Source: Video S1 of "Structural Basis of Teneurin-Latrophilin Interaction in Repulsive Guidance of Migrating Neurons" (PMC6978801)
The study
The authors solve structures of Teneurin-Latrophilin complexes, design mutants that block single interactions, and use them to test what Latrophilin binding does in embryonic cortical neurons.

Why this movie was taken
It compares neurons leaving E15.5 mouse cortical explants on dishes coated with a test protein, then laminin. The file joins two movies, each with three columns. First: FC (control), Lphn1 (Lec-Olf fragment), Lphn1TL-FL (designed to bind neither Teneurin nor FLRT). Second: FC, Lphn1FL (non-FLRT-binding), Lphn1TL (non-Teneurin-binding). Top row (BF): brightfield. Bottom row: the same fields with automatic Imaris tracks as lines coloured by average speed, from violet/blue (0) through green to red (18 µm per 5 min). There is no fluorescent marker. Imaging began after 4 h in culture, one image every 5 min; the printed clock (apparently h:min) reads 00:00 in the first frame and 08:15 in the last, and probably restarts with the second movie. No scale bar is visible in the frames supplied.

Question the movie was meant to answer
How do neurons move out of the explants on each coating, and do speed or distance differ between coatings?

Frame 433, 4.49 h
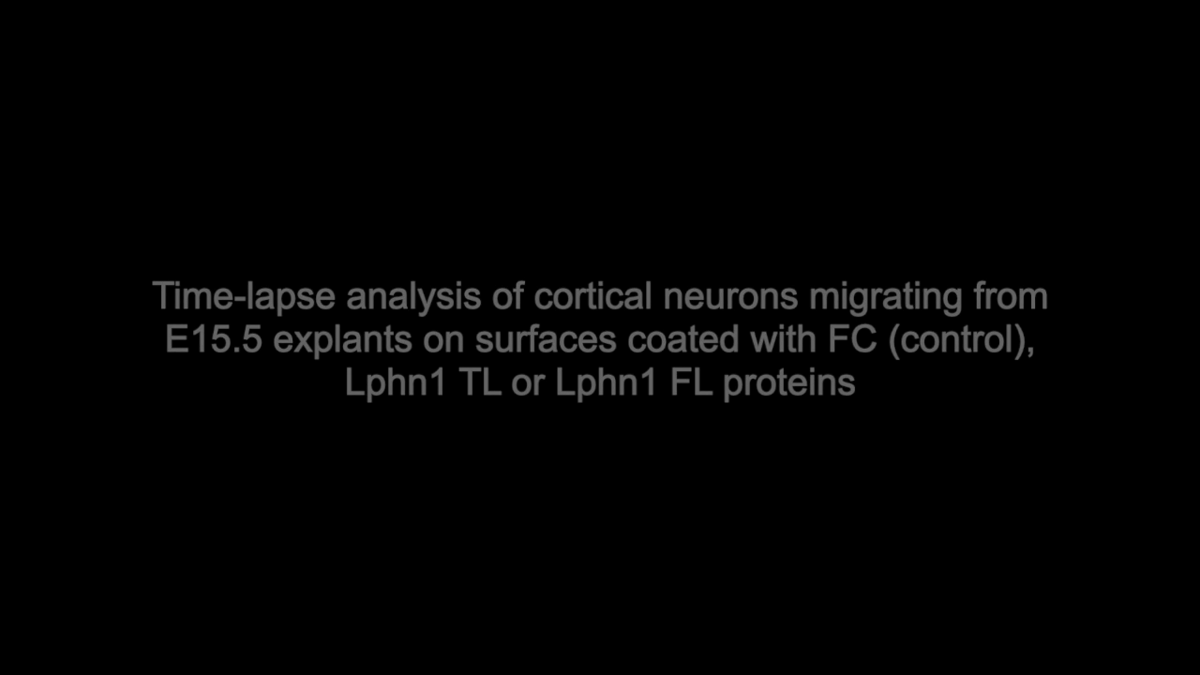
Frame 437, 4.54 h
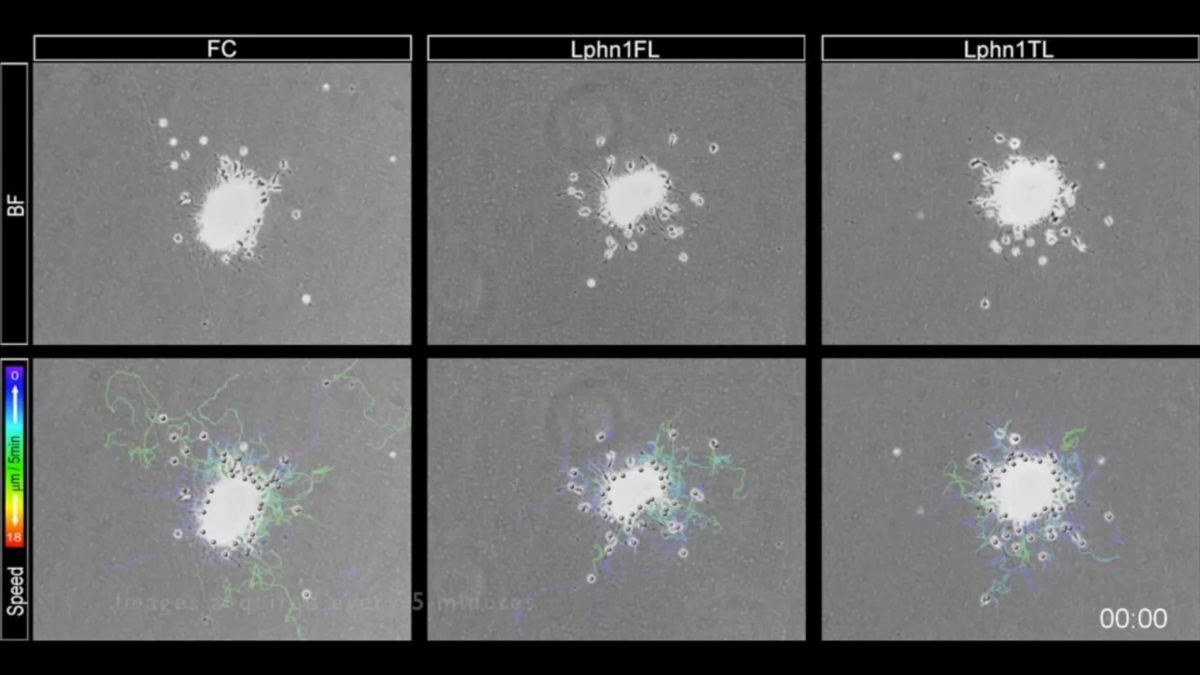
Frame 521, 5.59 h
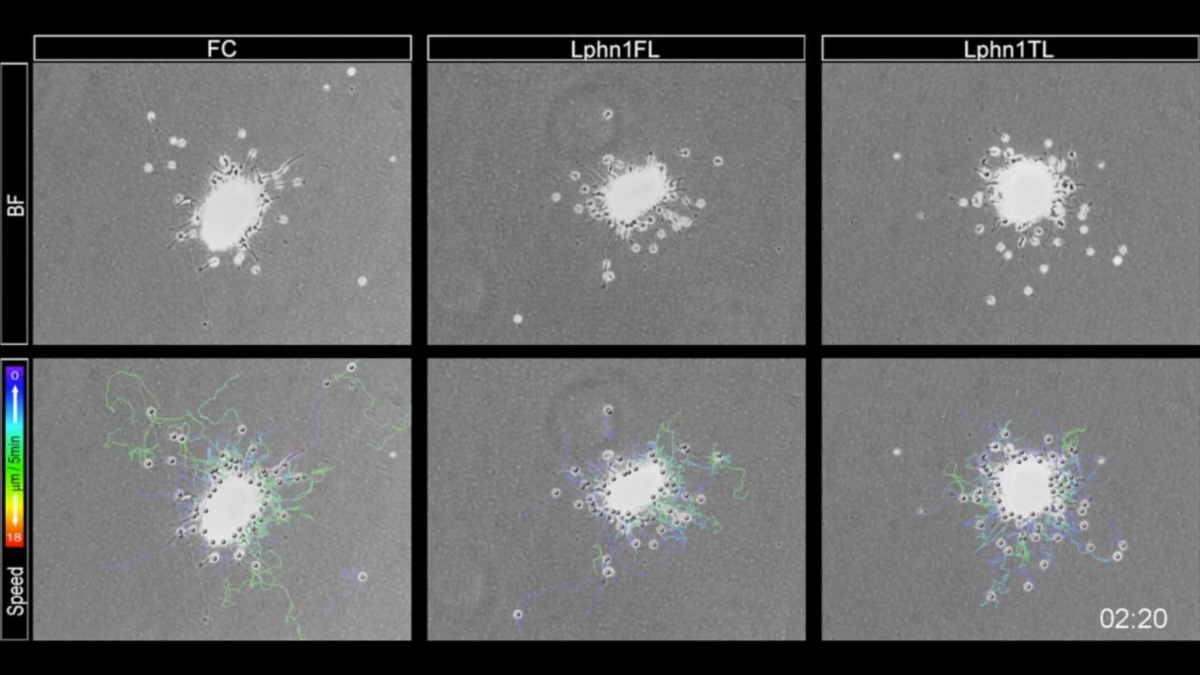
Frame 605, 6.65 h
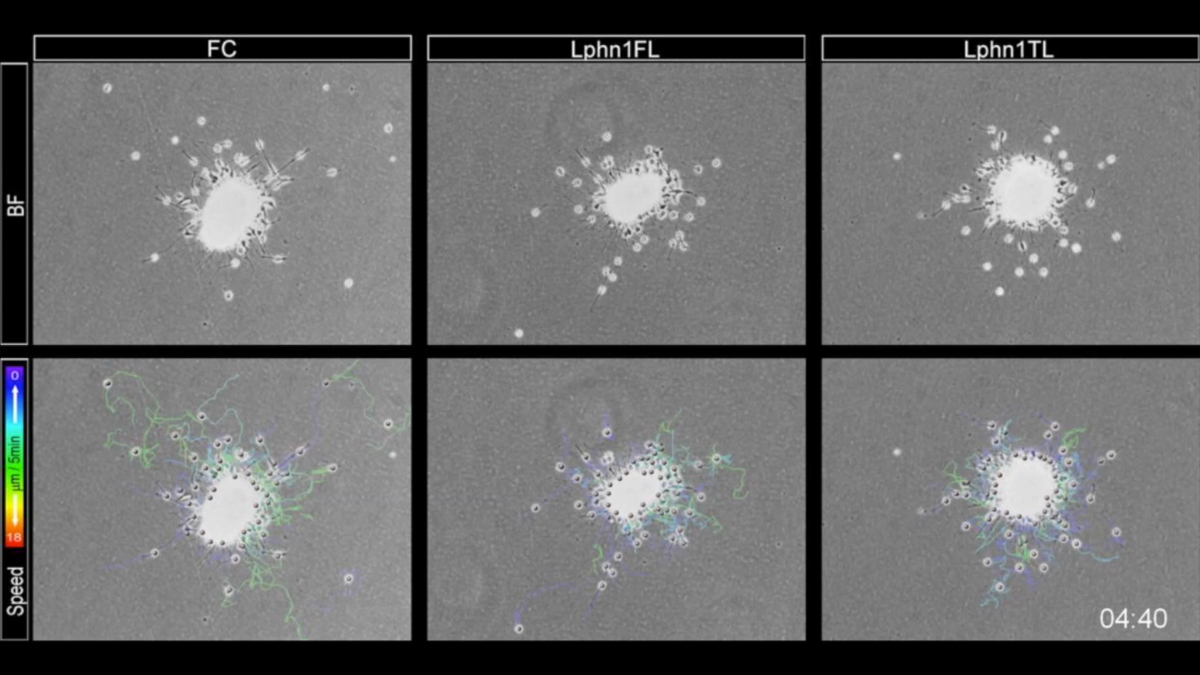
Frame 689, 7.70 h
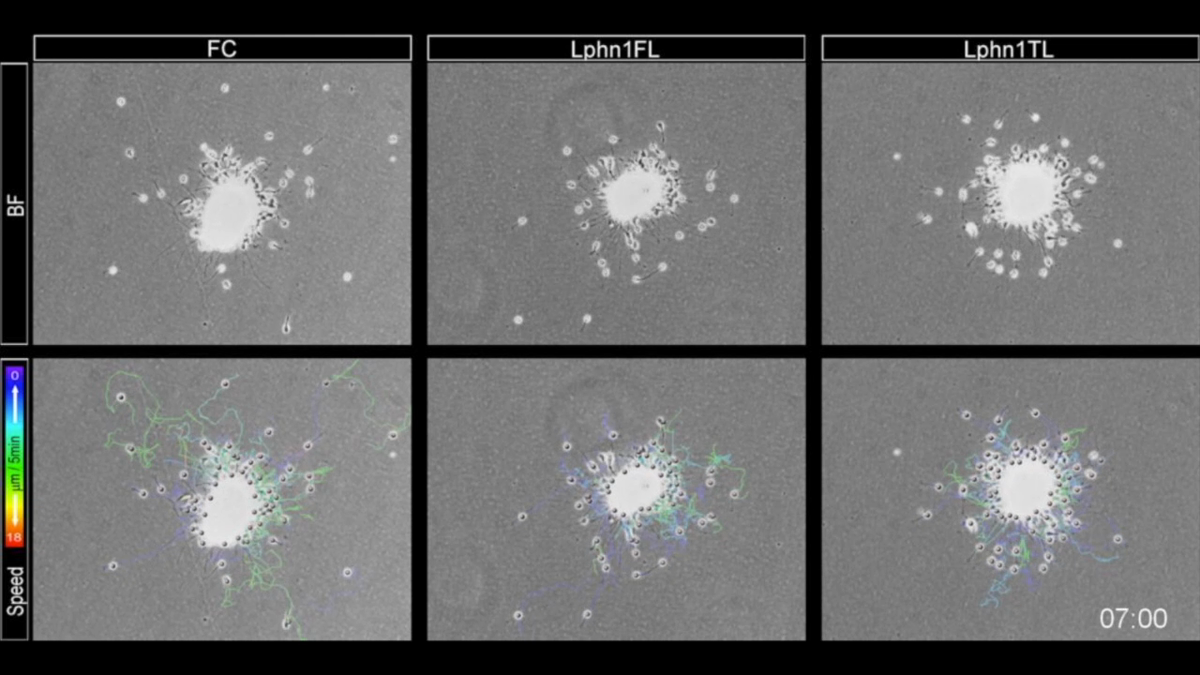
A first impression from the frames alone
Two separate outliers creep outward for hours, step back faster, then stay parked. Seen: the neuron above the explant creeps outward until about 02:25, moves back toward it by a cell diameter or more between about 02:25 and 03:00, then hardly moves to the end. The lower-left outlier runs, then creeps outward until about 04:00, pauses, and steps back by roughly a cell diameter between 04:40 and 05:05, then also parks. The explant and neighbouring cells do not jump at those times, so field drift is unlikely. Earlier notes record the first return but miss the lower-left step and the shared slow-out, faster-back, park sequence. Inference: this looks less like random turning and more like collapse of a leading process, or recoil of a cell tethered by a thin unseen process. Lphn1FL should still engage Teneurin, so adhesion to the coating could build up and then fail. Two cells is few, and a Lphn1TL outlier at lower right also reverses, so it need not be specific to this coating.

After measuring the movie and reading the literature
Two stray neurons turn back; not special
Two neurons that had crawled away from a piece of embryonic mouse cortex really did step back, but neurons on the control coating do this too and backward steps are about as large as forward ones, so it looks like ordinary back-and-forth migration; what makes each cell turn is not settled.

Two neurons on the Lphn1FL coating were said to creep outward for hours, step back faster, and park; the idea offered was leading-process collapse or recoil of a tethered cell.

The backward moves are real in both. Static background shifts by at most 0.15 px, the 100 time points are continuous, and no other soma was close enough to be swapped. The upper cell went from 66 to 88 px from the explant centre by 02:25 and was back at 59 px by about 03:50. The lower-left cell reached 180 px and at 04:50-05:10 stepped 9 px inward, 54 degrees off the direct line.

The shared signature is weaker. Measured against its own fastest outward leg, only the upper cell returns faster (2.4 against 1.7 px per 5 min); the lower-left is slower (2.2 against 3.7). Only the lower-left truly parks.

The behaviour is not special to this coating. Inward moves of at least 8 px within an hour occur in 8/15 FC, 5/18 FL and 11/24 TL tracks. Out-then-back events number 12, 4 and 11 in similar observation time, or 7, 4 and 3 with stricter isolation. Inward and outward steps do not detectably differ in size, though FC and TL lean slightly towards larger inward steps (p = 0.09 and 0.11). There is one explant per coating, so no difference between coatings is claimed.

What makes the cells turn is untested. In both named cells a thin process was seen on the destination side before the move, as expected if neurons choose a new leading process. I tested this more widely and it does not generalise: of 14 isolated events, 7 had such a process at first detection (3 FC, 4 FL), 4 had none visible, and 3 (all TL) had it elsewhere. At turns generally only 9 of 21 cells had processes pointing to the coming movement. Processes are at the resolution limit and the scan is rough. Retraction of an outward process therefore stays open, above all on TL. Tether recoil is unlikely: the upper cell's return lasts 85 minutes at ordinary speed, and the lower-left moves sideways.

The source paper analyses average speed and track length only; its track maps show winding paths without scoring direction. Polarity reversals are described in cortical interneurons (PMC10695954), and frequent changes of direction in multipolar projection neurons (PMC4231986). Nothing new is left beyond two more examples.

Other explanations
1. Collapse or retraction of an outward leading process (about 12%; raised after). For: A's soma turns round and bright at 02:25-02:30; in TL events the visible process lay away from the return in 3/3. Against: in A and B (2 of 2) no outward process is seen to collapse.
2. Tether recoil, or adhesion to Lphn1FL building up and failing (about 6%). For: A's inner process; return about 1.4 times its fastest outward leg. Against: return lasts about 85 min at migration speed; B moves 54 degrees off inward with no visible tether; FC events at least as frequent.
3. Contact with a neighbour's process pulls or steers the cell (about 10%, A only). For: processes appear to meet at 02:40-02:45. Against: the turn began earlier; 1 cell.
4. Drift, splice or identity swap (about 1%): background <=0.15 px; nearest neighbour >=23 px (A) and >=83 px (B).
Rivals 1 and 3 can coexist with ordinary turning, so figures do not sum to 100.

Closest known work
PMC10695954 (opened by keyword), nearest: in migrating cortical interneurons branches form from the soma, the centrosome selects a new leading process, the former retracts, giving 'polarity reversals'. Same: reversal of migrating neurons with process exchange. Differs: interneurons, labelled cells; here the exchange is not demonstrated.
PMC4231986 (opened by keyword): multipolar projection neurons move sideways, up and down with frequent changes of direction. Same: cell class and erratic movement; differs: in tissue.
PMC9774038 (opened by keyword): interneuron directional control; less close.
PMC6978801 (source, opened): winding tracks drawn, not analysed.
PMC13269823 (opened by keyword): no match for explant, time-lapse, backward, retract, nanofib.
PMC3236753 (not opened, abstract opening only).
Left as new: only a description of two such reversals on this coating.

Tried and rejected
Process scan without clean background: hit panel border and mottled light. Temporal-median background: parked cells left dark ghosts that mimicked processes; its visible-process control returned 75 degrees instead of the visible lower-left process, so it failed. Cell-masked background removed ghosts; scan agrees with what is seen for B, weak for A. It was not re-run on that control cell, so a check is a rough test and its negative parts may reflect poor detection as well as biology. The idea that a process predicts every turn was tested in a check and is dropped as a general claim (9/21 cells at turns; 0/3 TL events). While moving inward the process did point ahead in 6/7 FC and 8/9 FL cells but 2/4 TL. First tracking of B lost it at an 8 px limit, fixed in a check. Event counts near the explant may contain identity swaps; five FC and TL cases were checked by eye.

